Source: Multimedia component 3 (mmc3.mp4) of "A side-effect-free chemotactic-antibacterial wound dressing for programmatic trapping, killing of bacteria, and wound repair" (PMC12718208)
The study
The authors make a hydrogel dressing from methacrylated gelatin (GelMA), silver nanoparticles wrapped in carboxymethyl chitosan (CMCS-Ag) and the tripeptide RGD, and test how bacteria and infected wounds respond to it.

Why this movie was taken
It belongs to a confocal fluorescence assay of live Escherichia coli next to hydrogel. Gel was formed in a confocal dish, half was cut away with a blade, the rest was hydrated, a bacterial suspension (OD600 0.6) was added, and recording began immediately. Red marks the bacteria; the figure legend assigns red-labelled E. coli to GelMA/CMCS-Ag/RGD gel and blue-labelled E. coli to the GelMA control. This file is red, so it is probably the GelMA/CMCS-Ag/RGD sample, but its caption does not say so, and the methods mention GFP instead. Single panel, 720 by 720 pixels; no labels, clock or scale bar; frame interval not given. The file has 4353 frames, only about 368 distinct, so many repeat. Which side is gel is not labelled.

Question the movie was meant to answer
How are the bacteria distributed and how do they move relative to the hydrogel over time, if at all?

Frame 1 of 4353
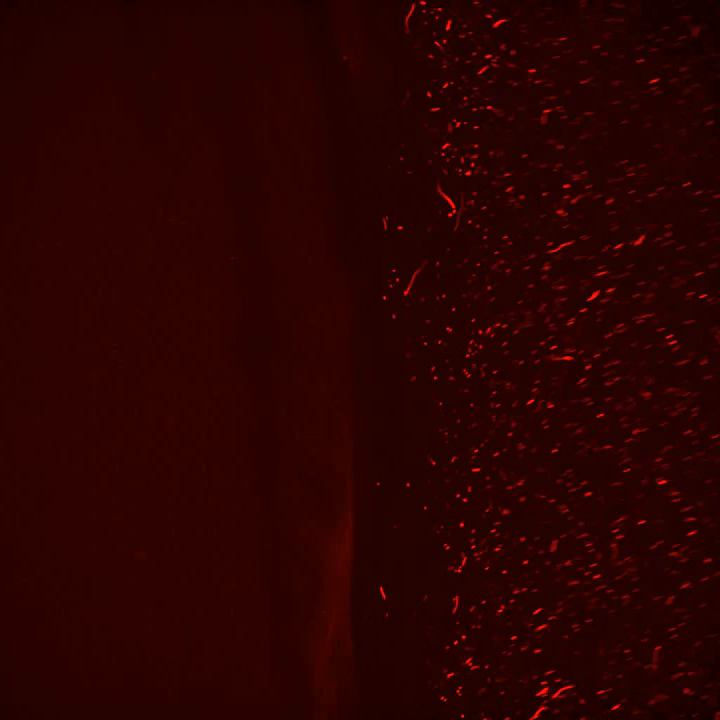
The system is a suspension of live E. coli facing a cut block of gelatin-based hydrogel. E. coli can swim by rotating flagella, alternating runs and tumbles and biasing them along chemical gradients, but fluid flow can also carry cells passively. The gel, probably the silver/RGD version, could act on them by releasing silver, which damages envelopes and enzymes, or by holding cells at its surface through charge or adhesion. RGD is best known as a ligand for animal integrins, which E. coli lacks, so any attraction to it needs showing. The assay asks whether cells approach, enter, stick to or avoid the gel.

At the start, the bacteria occupy only one side. The nearly cell-free, faintly hazy side with a sharp border is probably gel, and a sparsely populated strip separates it from the dense suspension. That strip may be fluid not yet reached or a sloping cut edge; one frame cannot show repulsion. Far from the border, cells appear as short, nearly parallel streaks, while those nearest it are dots. Shared orientation suggests drift during exposure, slower near the gel, rather than randomly directed swimming. A few long, curved bodies are probably filamentous cells or chains, likely present before gel contact since recording began immediately.

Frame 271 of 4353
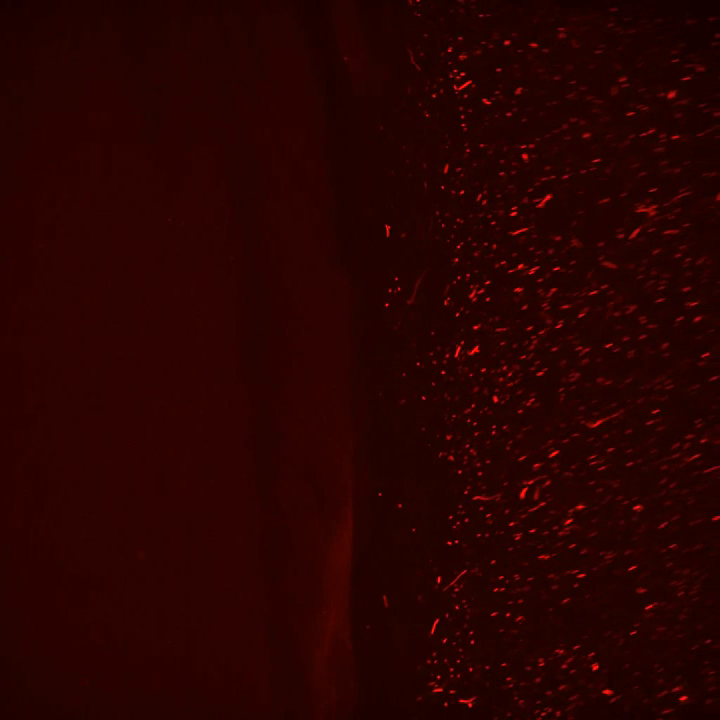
Fluid flow now looks like the main thing moving these E. coli, and in the bulk suspension it carries them obliquely toward the gel. One long cell can be followed inward from the far side, its path lying roughly along the axis of its neighbours' streaks. This supports the earlier drift reading. Independent run-and-tumble swimming would scatter headings, although motility could be hidden beneath the flow.

Close to the gel, transport changes: the few cells in the sparse strip creep along the border together, by little more than a cell length, while the gel edge stays put. They are therefore probably suspended in slow fluid near a wall rather than fixed to the gel. Drag at the boundary would turn and slow the stream, and could keep the strip nearly empty without chemical repulsion.

No cells visibly enter the gel. The filaments nearest it fade almost in place: one falls to about a quarter of its starting signal while other cells and the gel haze barely change. General bleaching would dim them all, so these filaments are probably leaving the focal plane; silver damage cannot be inferred.

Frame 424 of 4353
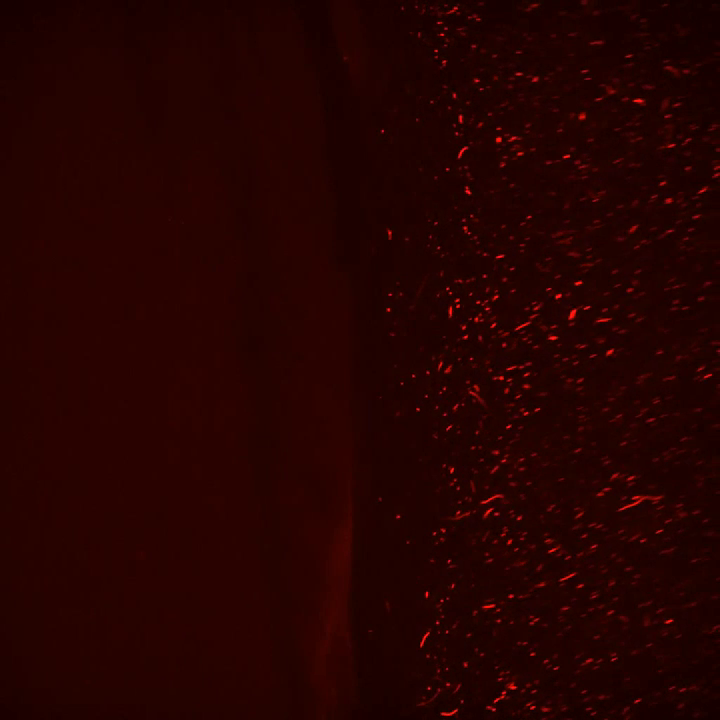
The current still carries the E. coli toward the gel at a roughly steady pace, but it brakes as it nears the border. In the bulk, a bright rod and a long filament entering from the far side both drift inward and slightly along the gel edge. Two neighbouring rods near the inner margin of the suspension follow the same heading several times more slowly; the outer one gains on the inner, so the gap between them narrows. In the sparse strip, cells barely advance and only creep parallel to the border.

This graded slowing fits viscous drag near a wall, with fluid probably turning along the edge or out of the focal plane. No cell turns back, as active avoidance might require, and none visibly enters the gel. The inner margin shifts inward only slightly, without clear crowding, so neither capture nor attraction is shown. The filament in the strip loses about half its remaining signal while the gel haze and other cells lose about a tenth, so it is probably still leaving the focal plane; damage to this one cell cannot be excluded.

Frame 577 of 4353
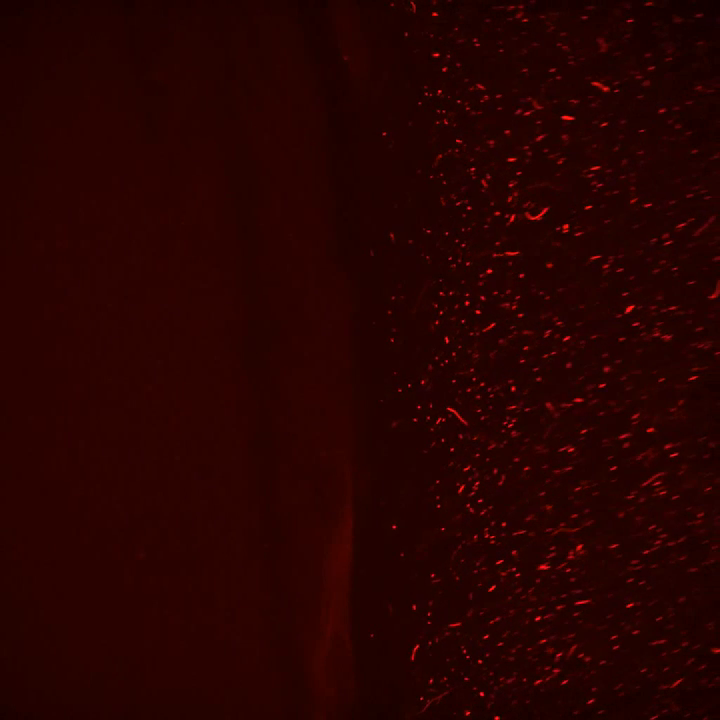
The E. coli are still being carried rather than steering themselves. The clearest sign is a long filament at the inner margin of the suspension, which drifts toward the gel and along its edge nearly broadside, with its body held across its path. Swimming E. coli normally travel along their long axis, so flow is probably moving this cell. It covers less than half the distance of the paired long bodies deeper in the suspension, extending the braking pattern toward the wall.

The stream also seems to have a depth component. The filament sharpens and a curved one brightens as it travels inward, while the paired bodies and another bright cell dim en route. Cells crossing the focal plane would explain this better than silver toxicity.

Cells in the strip only creep along the border. A few more are now visible there and the inner margin edges slightly gelward, consistent with slow advection or mixing. None visibly enters the gel or accumulates on its surface, so attraction or killing remains unshown.

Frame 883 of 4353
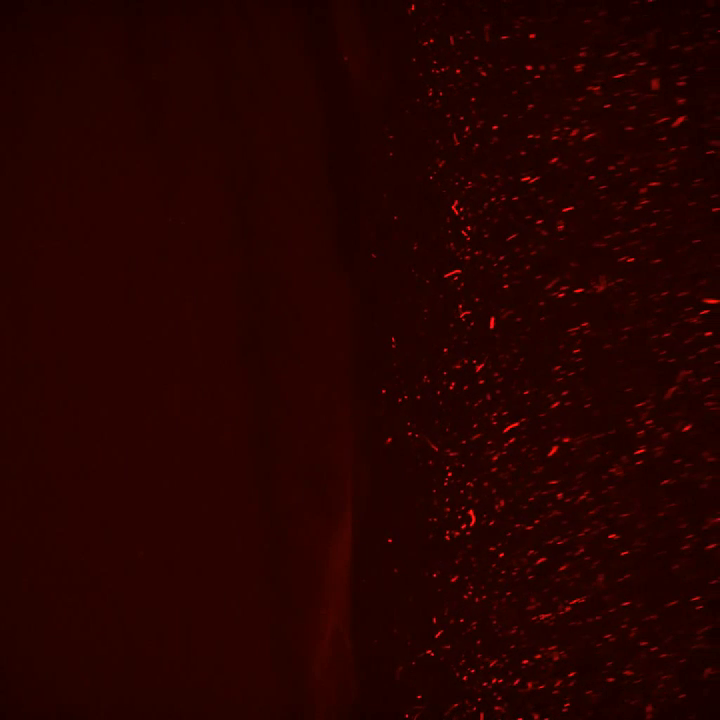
The E. coli still ride a steady current, and its gelward part weakens faster than its edgewise part. A rod in the suspension advances several times faster than the long filament at the inner margin, and a curved cell between them moves at intermediate speed. Yet the filament slips along the edge almost as quickly as the curved cell. Toward the wall its path therefore bends parallel to the gel, strengthening the idea that fluid turns there. A short rod also drifts gelward with its body held broadside, which again suits passive transport better than swimming.

Bacteria keep arriving without clear crowding at the margin, so some probably leave along the edge or in depth. The curved cell and broadside rod brighten as they approach, while the filament fades; focus changes remain likelier than silver damage.

Strip cells creep along the border by a few cell lengths at most. None visibly enters the gel, and one spot at its edge stays fixed throughout, perhaps a stuck cell or particle, so capture remains unshown.

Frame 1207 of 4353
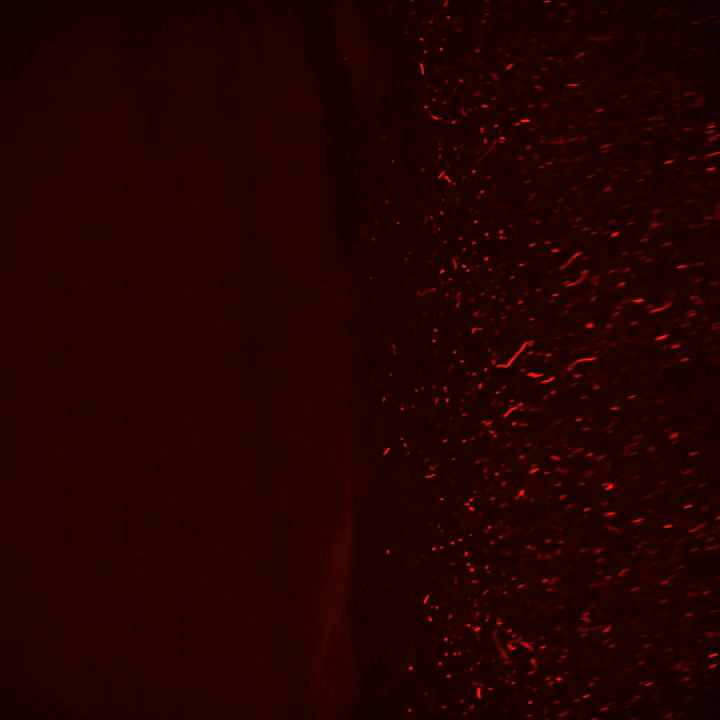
The current is now delivering a loose group of long, bent E. coli from the far side of the suspension. These are probably filaments that kept elongating without dividing, or chains. Agents that block division, such as beta-lactams, make E. coli filamentous in other work (PMC4367913), and silver stress might do so too, but these cells were already long well away from the gel, so contact with it is an unlikely cause.

The filaments share one heading, and their gelward speed falls in order of distance: the outermost covers over twice the ground of the leader. A long body already at the inner margin is several times slower again, and it slips along the edge almost as far as it approaches. This extends the braking and turning pattern expected of fluid near a wall.

Two incoming filaments sharpen as they advance, whereas the curved cell that brightened earlier now fades. Passage through the focal plane explains both better than silver damage. Strip cells still creep along the border, the edge spot stays fixed, and none visibly enters the gel.

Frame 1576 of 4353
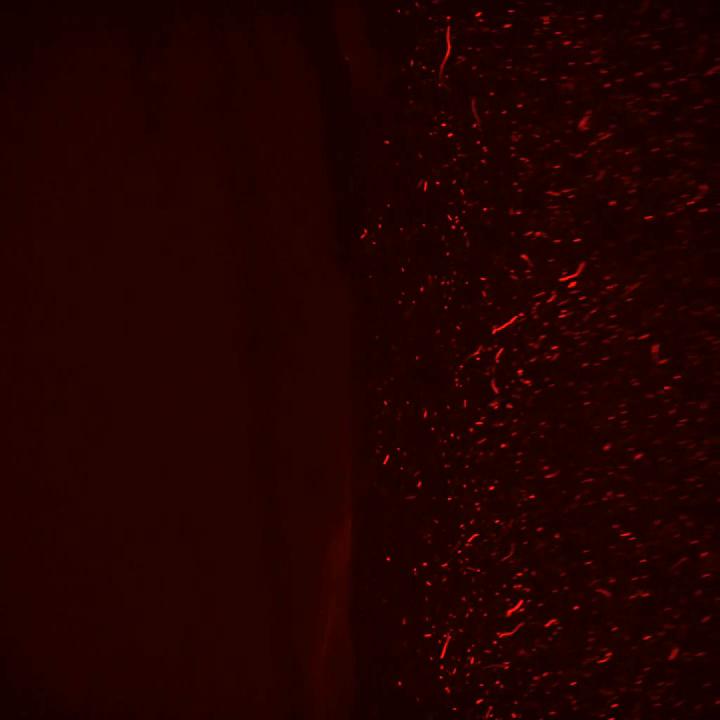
The current carries one group of E. coli filaments up to the slow zone and out of view, then brings in others, so arrival does not pile cells up at the inner margin of the suspension. The earlier leaders fade near that margin within the first part of the interval. They probably left the focal plane with fluid turning in depth, although lysis cannot be strictly excluded.

Several long bodies near the gel now lie almost parallel to its edge, while those farther out point obliquely inward. A stream that brakes and spreads along a wall should turn and stretch flexible bodies this way. One hooked filament looks straighter as it drifts gelward broadside, consistent with this, though a focus change could mimic it. Lower down, another broadside filament moves several times more slowly than a bright body behind it.

Beside the gel, the visible cells increase by about half, from roughly 13 to 19. A few sit very close to the upper gel border and barely move. Sticking is possible, but near-wall creep could look the same. None visibly enters the gel.

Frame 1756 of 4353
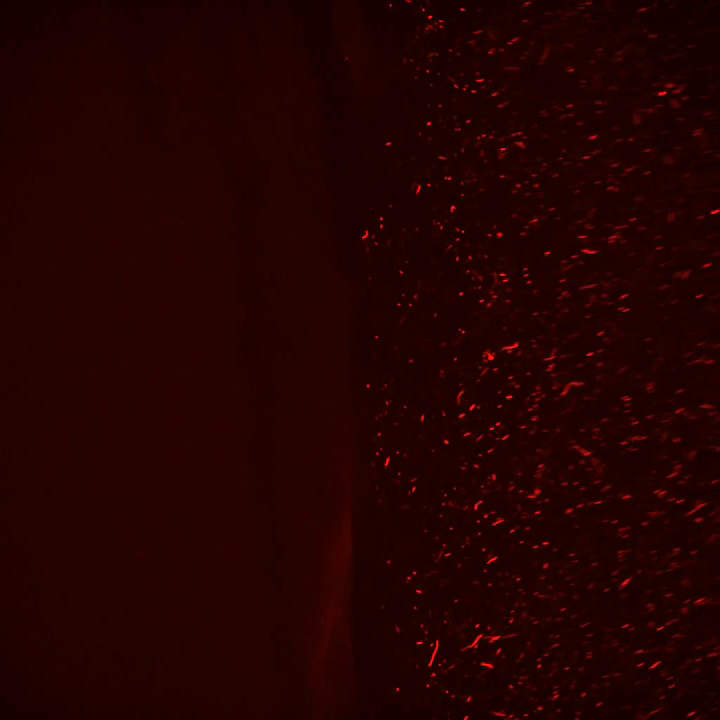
The current is still carrying the E. coli gelward, and it seems to reorient their longer bodies on the way in. A broad, blurred filament deep in the suspension starts broadside to the stream, then ends as a sharper, bent body lying obliquely along it, losing speed as it approaches. Velocity differences across a flexible cell would turn it like this, and movement into focus probably adds to the change. Ahead of it, a hooked cell shrinks to a compact knot while a trailing rod closes in slightly: it may be folding or turning end-on where the stream brakes, though a small clump is also possible.

The main change is beside the gel, where the visible cells rise from about 19 to 32. They slip along the edge by less than one short cell length and have almost no gelward motion, while those farther out in the strip still creep gelward. Some of the newcomers brighten where they are, so they may be arriving from another depth. Adhesion is possible for the slowest, but nearly still wall fluid remains sufficient.

The earlier long bodies at the upper margin fade without piling up, again suiting loss in depth. None visibly enters the gel, and killing remains unshown.

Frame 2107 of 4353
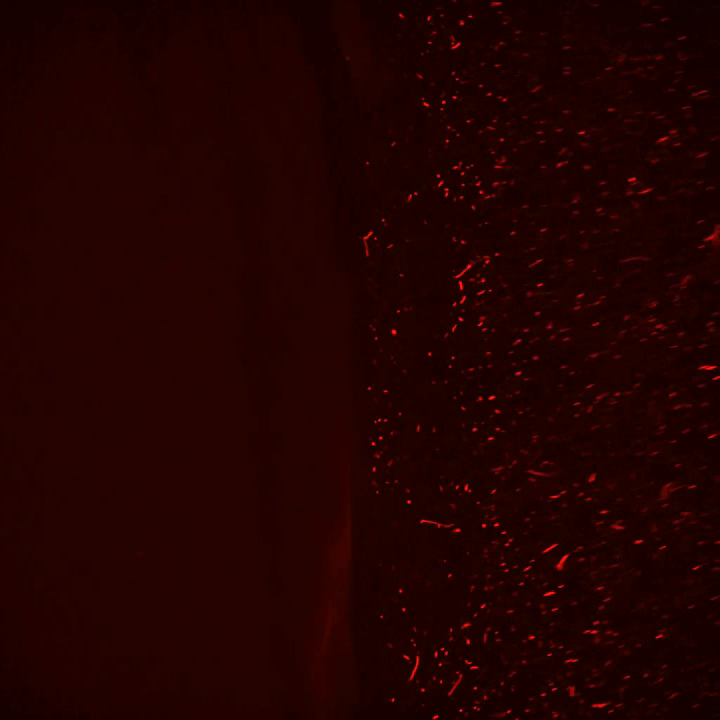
The current continues to feed E. coli toward the slow layer by the gel, where following cells catch up with those ahead. A long filament comes into focus near the inner margin and creeps gelward end-on, while a rod behind it covers about three times the distance and almost reaches its tail. Their convergence fits near-wall braking and need not mean that the cells adhere to each other. A faster filament deeper in the suspension slows, then fades, as others did.

A bent cell at the upper gel border stays almost in place and comes to show a longer arm pointing along the edge. The arm does not swing out: it brightens gradually at a fixed angle, so a second body coming into focus is likelier than one cell held at an end and trailing. Attachment of the first body remains possible, because fluid this close to the gel is nearly still.

The file along the middle of the border gains only a few cells, while the strip behind it loses about a third of its visible cells. The two trends separate the border cells from the suspension without showing capture. None visibly enters the gel, and neither attraction nor killing is shown.

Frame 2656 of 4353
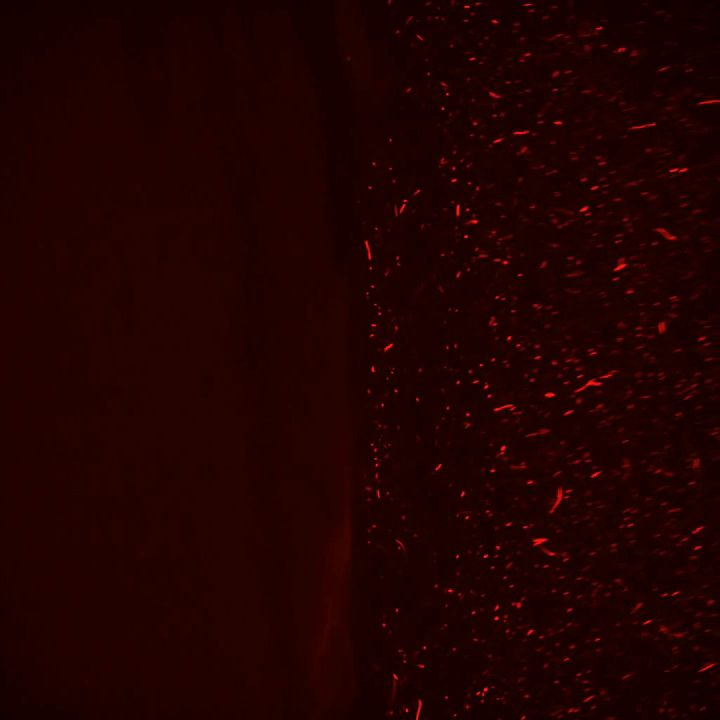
The E. coli beside the gel become more numerous while the current keeps moving the suspension behind them. Visible cells in this layer rise from about 30 to 48, and a loose single file grows longer and more continuous along the middle of the border. Its cells show almost no gelward motion but slip the same way along the edge, by one to two short cell lengths. The file stops a short, constant distance from the visible edge, which may mean that the true surface slopes at this depth. Very slow fluid explains this slippage better than firm attachment.

The bent body at the upper border proves to be two: a gap opens between its arms, then the outer one fades where it lies from the middle of the interval onward, leaving one straight body along the edge. That suits a second cell losing focus rather than a tethered cell swinging into line. The straight body creeps only a few tenths of its length, so loose holding is still possible for it.

Near the lower border, the outer of two filaments moves gelward nearly twice as far as the inner, though both slip similarly along the edge. Another at the inner margin fades while still creeping gelward, again suiting loss in depth. None visibly enters the gel, and neither attraction nor killing is shown.

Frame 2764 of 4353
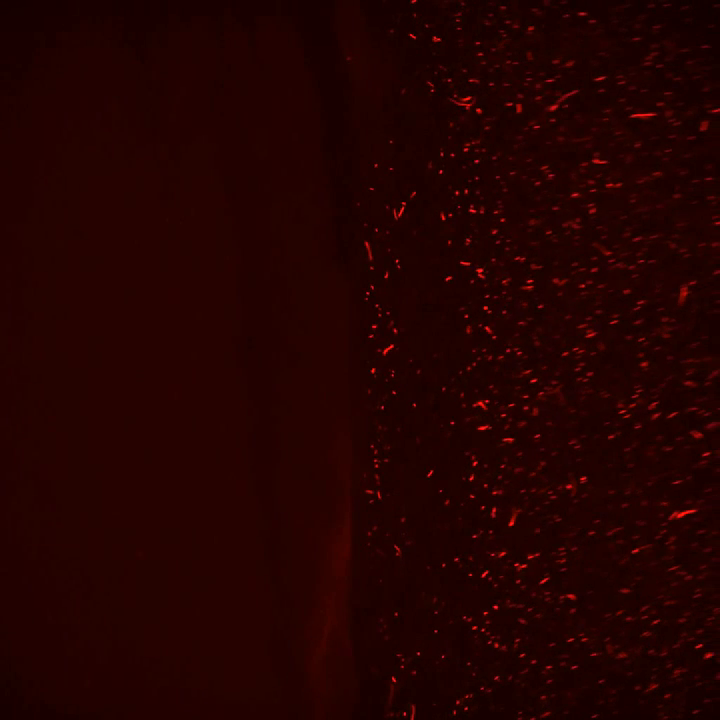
The file of E. coli along the gel keeps its order while the current goes on moving cells behind it, but it is not motionless. The straight body at the upper border and the evenly spaced cells lower down shift by a fraction of a cell length, and nearly nine in ten of the tracked cells move the same way along the edge. Over the same interval a rod deep in the suspension covers several cell lengths, a broadside filament nearer the margin about two thirds as far, and a rod crossing the sparse strip a small fraction of that.

This unbroken decline fits a layer of nearly still fluid beside a wall, in which neighbours would keep their spacing without sticking. Adhesion is possible for a few of the innermost cells but is not needed for the file as a whole.

The file gains few, if any, cells. The broadside filament shortens and dims, and another behind it fades, probably leaving focus. None visibly enters the gel, and killing remains unshown.

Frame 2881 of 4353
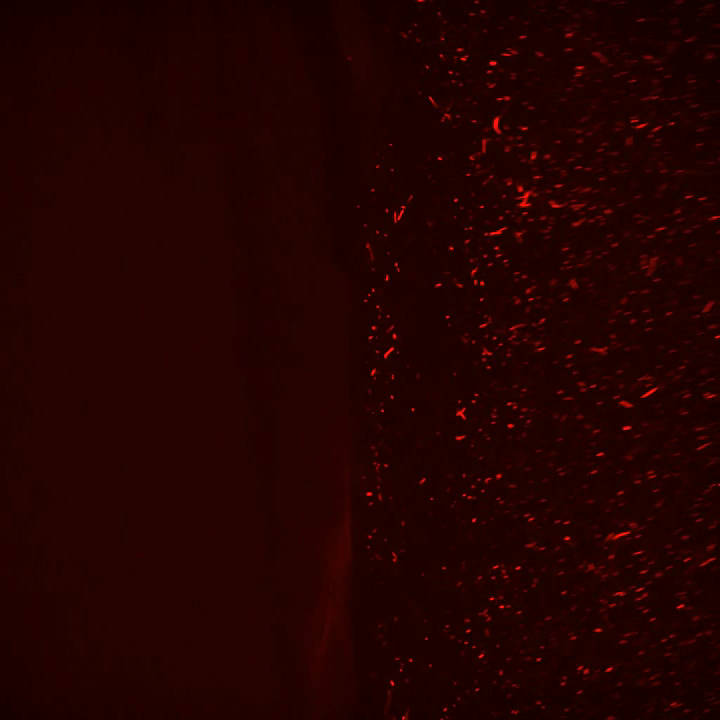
The current still feeds E. coli into the braking zone, and the slowing stream now appears to turn and fold a flexible filament. This body starts long and oblique in the upper suspension, drifts gelward and ends as a compact crescent lying almost parallel to the gel edge. Uneven drag along a bending cell could do this, although tilting in depth would also shorten it. Ahead of it, a U-shaped cell advances less than half as far, then loses much of its curve, probably by partly leaving focus.

A three-armed body at the inner margin keeps its outline while drifting, so it is probably crossed cells or a small clump moving as one. A looser group in the upper suspension also brightens together, but aggregation there is unproven.

The border file keeps its pattern, with only slight slippage along the edge. The inner margin thins in places instead of crowding, so ongoing delivery has not produced detectable capture. None visibly enters the gel.

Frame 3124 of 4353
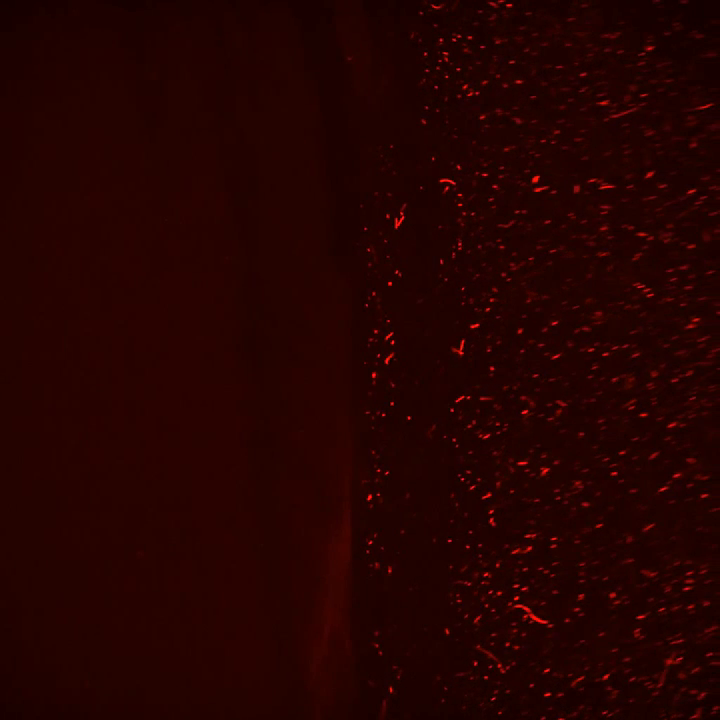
The current now shows single *E. coli* bodies braking and turning on the way to the gel, then lost from view before capture. A broad, blurred filament in the upper suspension starts broadside, sharpens into a body lying along the stream, slows, then fades. Nearer the inner margin, a body that first lies along the stream becomes three-armed and then check-shaped, its long arm nearly parallel to the edge. Its advance per unit time roughly halves, so shear near the wall is probably rotating it, though crossed cells could look similar.

The earlier three-armed body drifts slowly into the sparse strip and dims almost to nothing. Loss in depth fits best, but silver-induced lysis cannot be excluded for this one cell. The group that brightened together disperses or fades, weakening the aggregation idea.

The border file largely persists: its innermost cells hardly move while the outer ones slip slightly along the edge. The strip behind it stays nearly empty, so few cells seem to reach the file in this plane. None visibly enters the gel.

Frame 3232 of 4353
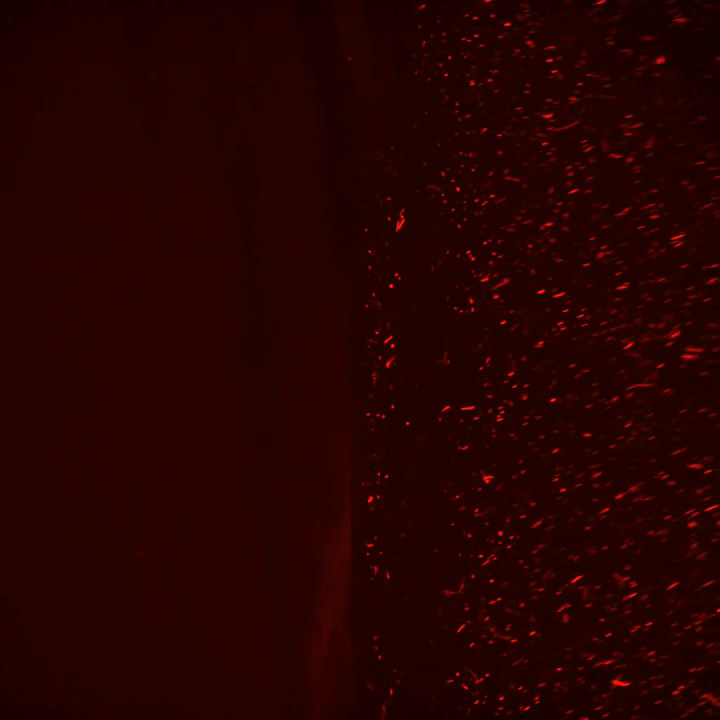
The braking current now appears to bring separate E. coli together, so some multi-armed bodies need not be clumps formed by stickiness. In the suspension just outside the inner margin, a rod leads a second body; the follower closes in, and by the end they look like one compact V. They may have touched, or may only overlap at different depths. Nearby, two rods also draw closer as the outer one advances gelward about a third farther, while both slip equally along the edge.

The check-shaped body from the last interval creeps gelward and fades without turning much further, so shear is weak there or its earlier change was partly overlap or focus. A long filament farther out also dims, again suiting loss in depth.

A V-shaped body near the upper border slips along the edge by a fraction of its length, about as fast as its neighbours, while its arms close together and a fainter rod comes to overlap its upper end. Several cells drifting at slightly different depths would look like this, and nothing shows that they are held. The file beside the gel keeps its pattern with slight edgewise creep. None visibly enters the gel, and killing remains unshown.

